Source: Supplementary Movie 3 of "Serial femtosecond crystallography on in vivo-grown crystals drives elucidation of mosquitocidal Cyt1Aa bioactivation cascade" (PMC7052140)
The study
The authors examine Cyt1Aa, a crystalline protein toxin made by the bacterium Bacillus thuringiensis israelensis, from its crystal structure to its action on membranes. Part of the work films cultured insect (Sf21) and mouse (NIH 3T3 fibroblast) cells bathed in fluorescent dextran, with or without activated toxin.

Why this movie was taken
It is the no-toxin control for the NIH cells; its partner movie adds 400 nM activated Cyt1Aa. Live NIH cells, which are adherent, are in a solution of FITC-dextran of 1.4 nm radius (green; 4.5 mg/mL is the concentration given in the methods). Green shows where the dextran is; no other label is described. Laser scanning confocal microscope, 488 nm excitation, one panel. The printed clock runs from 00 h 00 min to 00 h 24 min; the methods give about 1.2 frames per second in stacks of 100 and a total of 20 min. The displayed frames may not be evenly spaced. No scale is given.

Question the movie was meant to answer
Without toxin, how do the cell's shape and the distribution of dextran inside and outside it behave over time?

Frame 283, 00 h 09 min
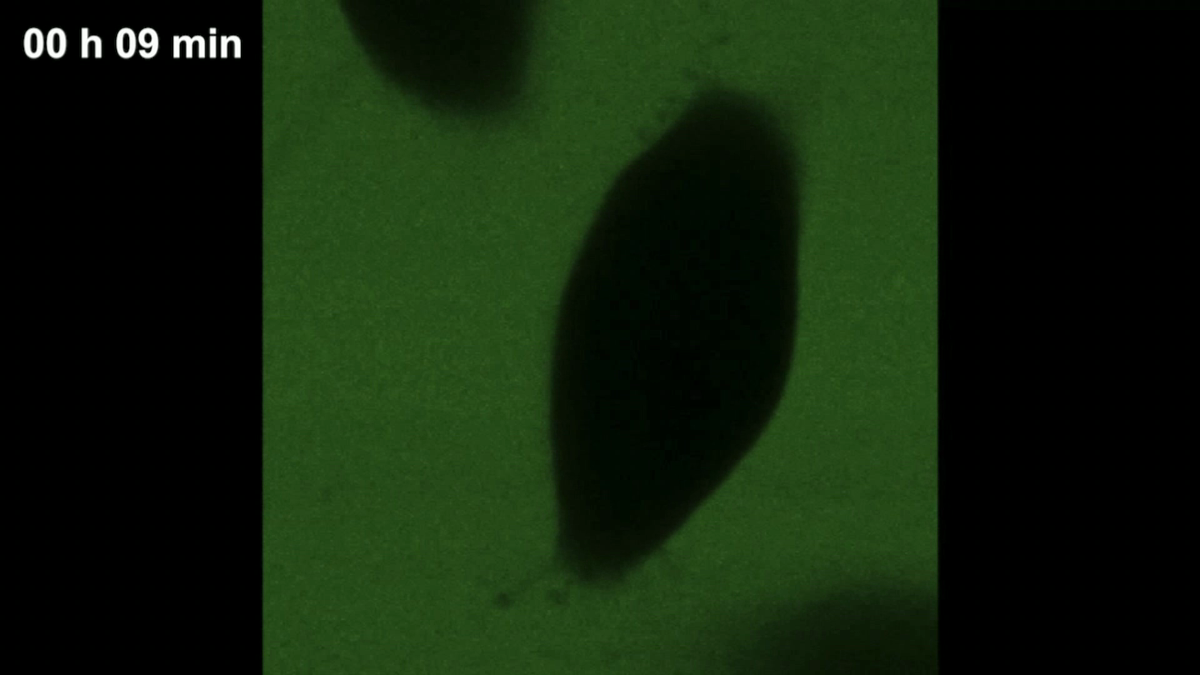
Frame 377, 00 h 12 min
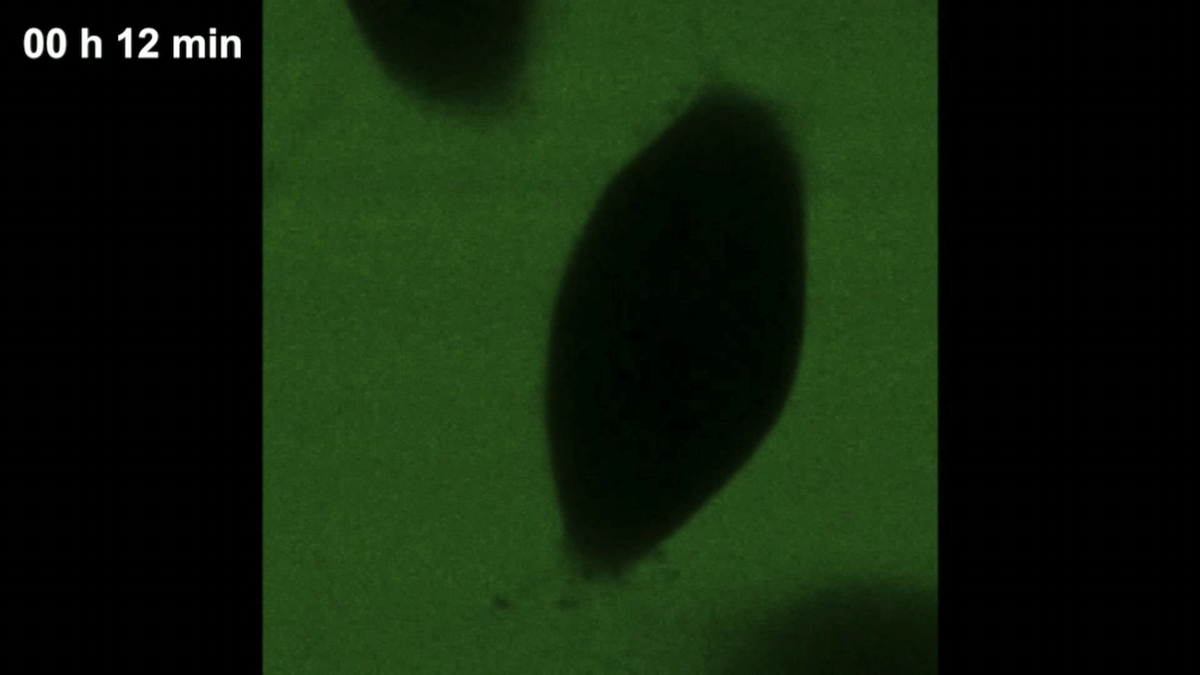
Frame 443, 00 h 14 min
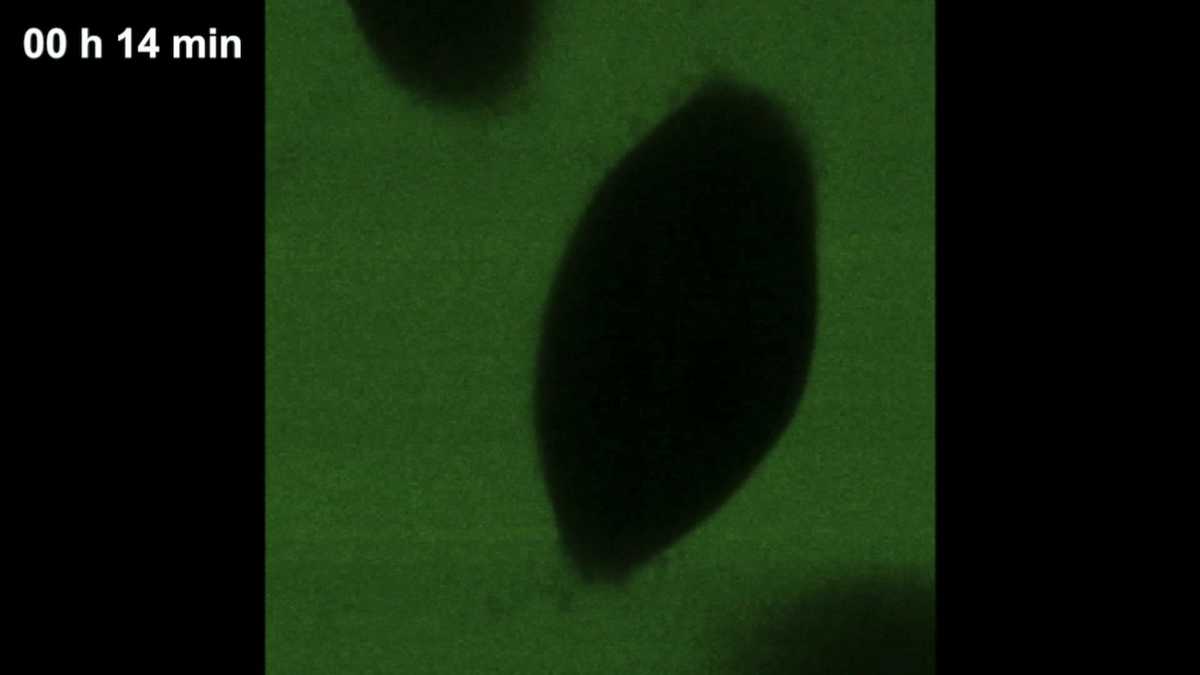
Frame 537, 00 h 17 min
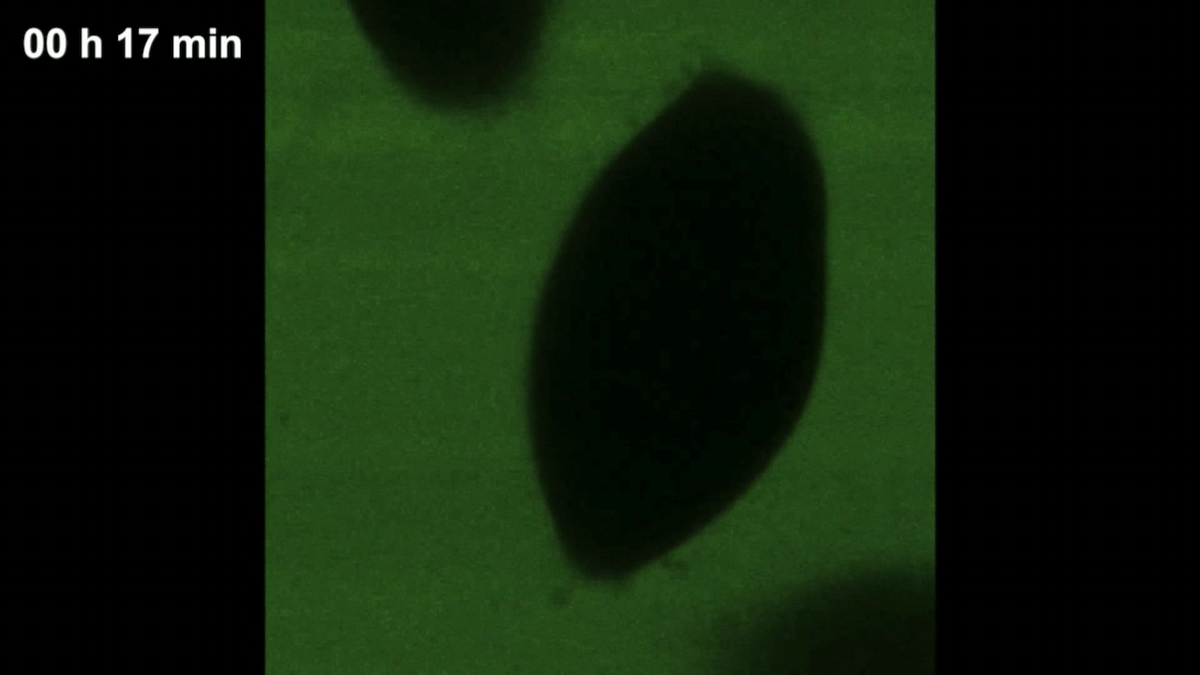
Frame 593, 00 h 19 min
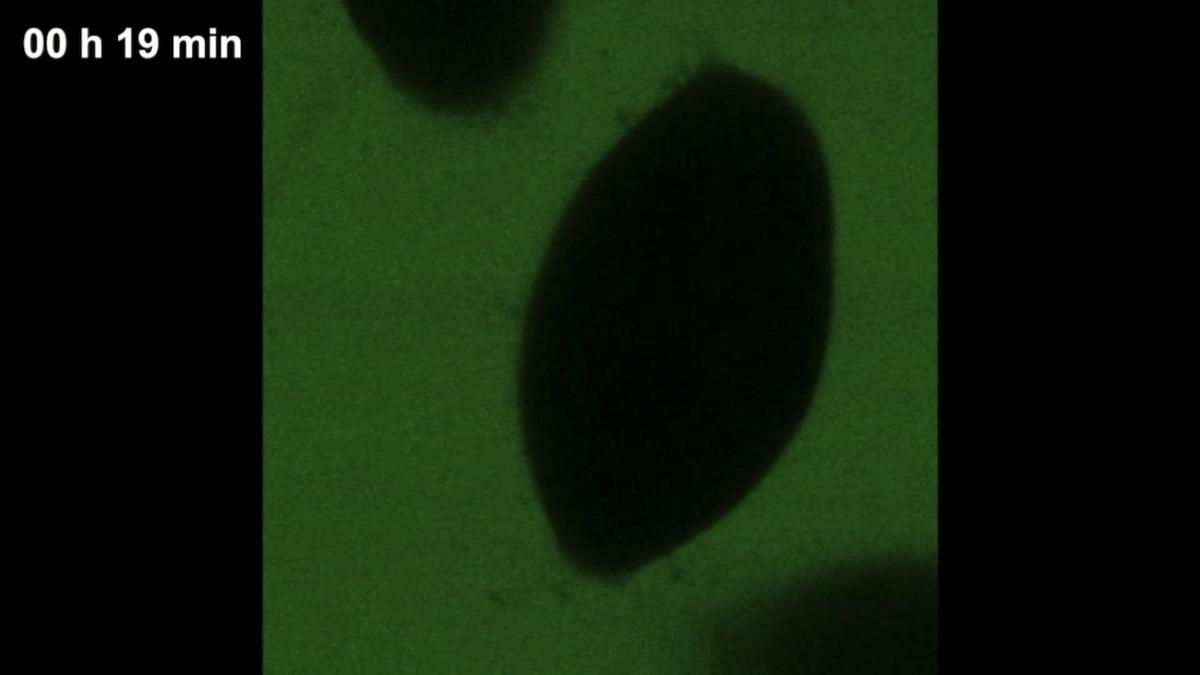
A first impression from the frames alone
An untreated fibroblast widens by about a third while staying dextran-tight. Seen: mid-body width is nearly constant for about nine minutes, then grows almost continuously to the end. Net length barely changes, and cytosol and nucleus stay dark. The growth continues between the stack-join steps, including 19 to 22 min when the outer knob keeps the same sharpness, so focus alone is a poor explanation. Established: water and small ions can cross membranes that exclude a 1.4 nm dextran. Inference: this is regulated or stress-induced swelling, rounding of a weakly attached cell, or both. If thickness did not fall, volume rose substantially, and the smooth bleb-free surface implies the cell drew on folded membrane reserve. The background describes this as a plain control, so the delayed onset and the size of the change are unexplained. It matters because shape change cannot then be credited to Cyt1Aa.

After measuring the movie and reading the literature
Some untreated control cells enlarge while excluding dextran
A mouse cell given no toxin grew about a third wider in the filmed slice while keeping the green dye out, and two untreated insect cells in a sister film grew too, but two other untreated mouse cells shown in the paper did not, so this may be swelling, rounding or a focus change and its cause is untested.

What could not be tested comes first. No z-stack exists, so volume is unknown, and no bath or light-dose control could be checked. The best available replicate is unfavourable: 0 of 2 further untreated NIH cells in Supplementary Fig. 13 visibly enlarge. Among untreated NIH cells the count is 1 of 3.

In that one cell the enlargement is plain. Mid-body width stays near 238 pixels for about nine clock minutes, then reaches 326 (+36%); section area rises 45% from its minimum. Both flanks move outward at five heights. The core stays at 11-12% of bath brightness, and the same measure does detect dextran entry in the toxin partner. The cell also withdraws a process, leaves fibres and shortens 7% before widening.

The film behaves like five joined stacks. The last two joins carry jumps worth about 17 of the 87 pixels gained, and neighbours change size together there, as refocusing would produce. The upper neighbour's edge sharpens while the left flank blurs. Yet most widening accumulates inside the last three stacks at 4.5-4.7 pixels per minute. The apparent onset is a gradual acceleration near a join.

The other control film supports real growth. Two of two fitted Sf21 cells, nearly round from the start, gain close to half in area with steady edge width. Rounding cannot easily explain that. Still, a cut-off neighbour first shrinks and ends only 13% larger, the cells' core signal falls in a way that focus could also cause, and an Sf21 control cell in the figure widens only about 4%. Both toxin cells enlarge before dextran entry (+28% and +7-8%), but with toxin present this cannot count as a control.

I give about 50% to slow swelling of an intact cell, with retraction; 20% each to focus change and to constant-volume rounding. The trigger is untested. A sudden dilution fits poorly, since published osmotic swelling is mostly over in one to two minutes.

The source paper uses these films to show dextran exclusion. I found no comment on control size; its Supplementary Fig. 13 series appears to stop before most of the growth. The practical lesson is narrow: enlargement seen in one toxin-treated cell is not by itself evidence of toxin action, while dextran entry, absent from the control cells, is unaffected. Swelling and rounding are well known, so this is a caution about a control, not a discovery.

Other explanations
1. Focal drift or refocusing explains most of the widening: about 20%. For: the joins, co-varying neighbours, upper edge sharpening and left edge blurring. Against: steady rates within three stacks; retraction fibres stay visible; Movie 1 edge width is flat. Decisive test (z-stack) not available.
2. Constant-volume rounding of a loosening cell: about 20%. For: the lower process withdraws leaving fibres and the cell shortens 7% before widening. Against: length later grows from 482 to 510 px. Thickness unseen, so not excluded.
3. Sudden hypotonic shock at time zero: under 5% alone. Opened papers report most osmotic swelling within 1-2 min; here widening starts after about 8-9 clock minutes. A gradual bath change remains open within the best reading.
4. Re-spreading or migration: about 4%; no lamellipodium seen.
5. Segmentation, bleaching or scale artefact: about 1%; three thresholds agree, bath level 73-78, scale change 0.7%.

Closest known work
Nearest for swelling: PMC7750460 (opened by passages): CHO cells in hypotonic media; same, intact adherent cells enlarge (mean +50% volume at 189 mosM within 2 min); differs, deliberate dilution, fast, early blebs, true confocal volumes.
PMC8649806 (opened by passages): HeLa, +22% with water + N + D, mostly in the first minute; differs in speed and cause.
PMC10165398 (opened by passages): interphase HeLa cells round up after partial adhesion loss, leaving retraction fibres; same retraction signs; differs, detachment induced.
PMC5064453 and PMC5862903 (not opened): Cyt toxins; relevance to untreated cells not assessed.
Left as new: only that 1 NIH and 2 Sf21 cells in this paper's no-toxin films enlarge slowly in one plane, unremarked. That is a note on a control, not a new phenomenon.

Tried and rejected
Watershed of touching Movie 1 cells failed (cells merged) and was replaced by radial ellipse fits; the Movie 1a fit is unstable after about 18 min, so its last values (+70%) were discarded, and free-contour points fall from 123 to about 60, so its late size is less certain. Frame differences could not find joins because of scan banding. A pure join artefact was rejected: widening occurs before frame 294 and within stacks. The claim that swelling is general to the assay was dropped: 1 of 3 untreated NIH cells. Using the toxin cells as extra evidence for non-specific swelling was dropped: toxin is present, and neighbours in Movie 4 already admit dextran by 6 min. Searches for light-induced and insect-cell swelling found nothing on point.

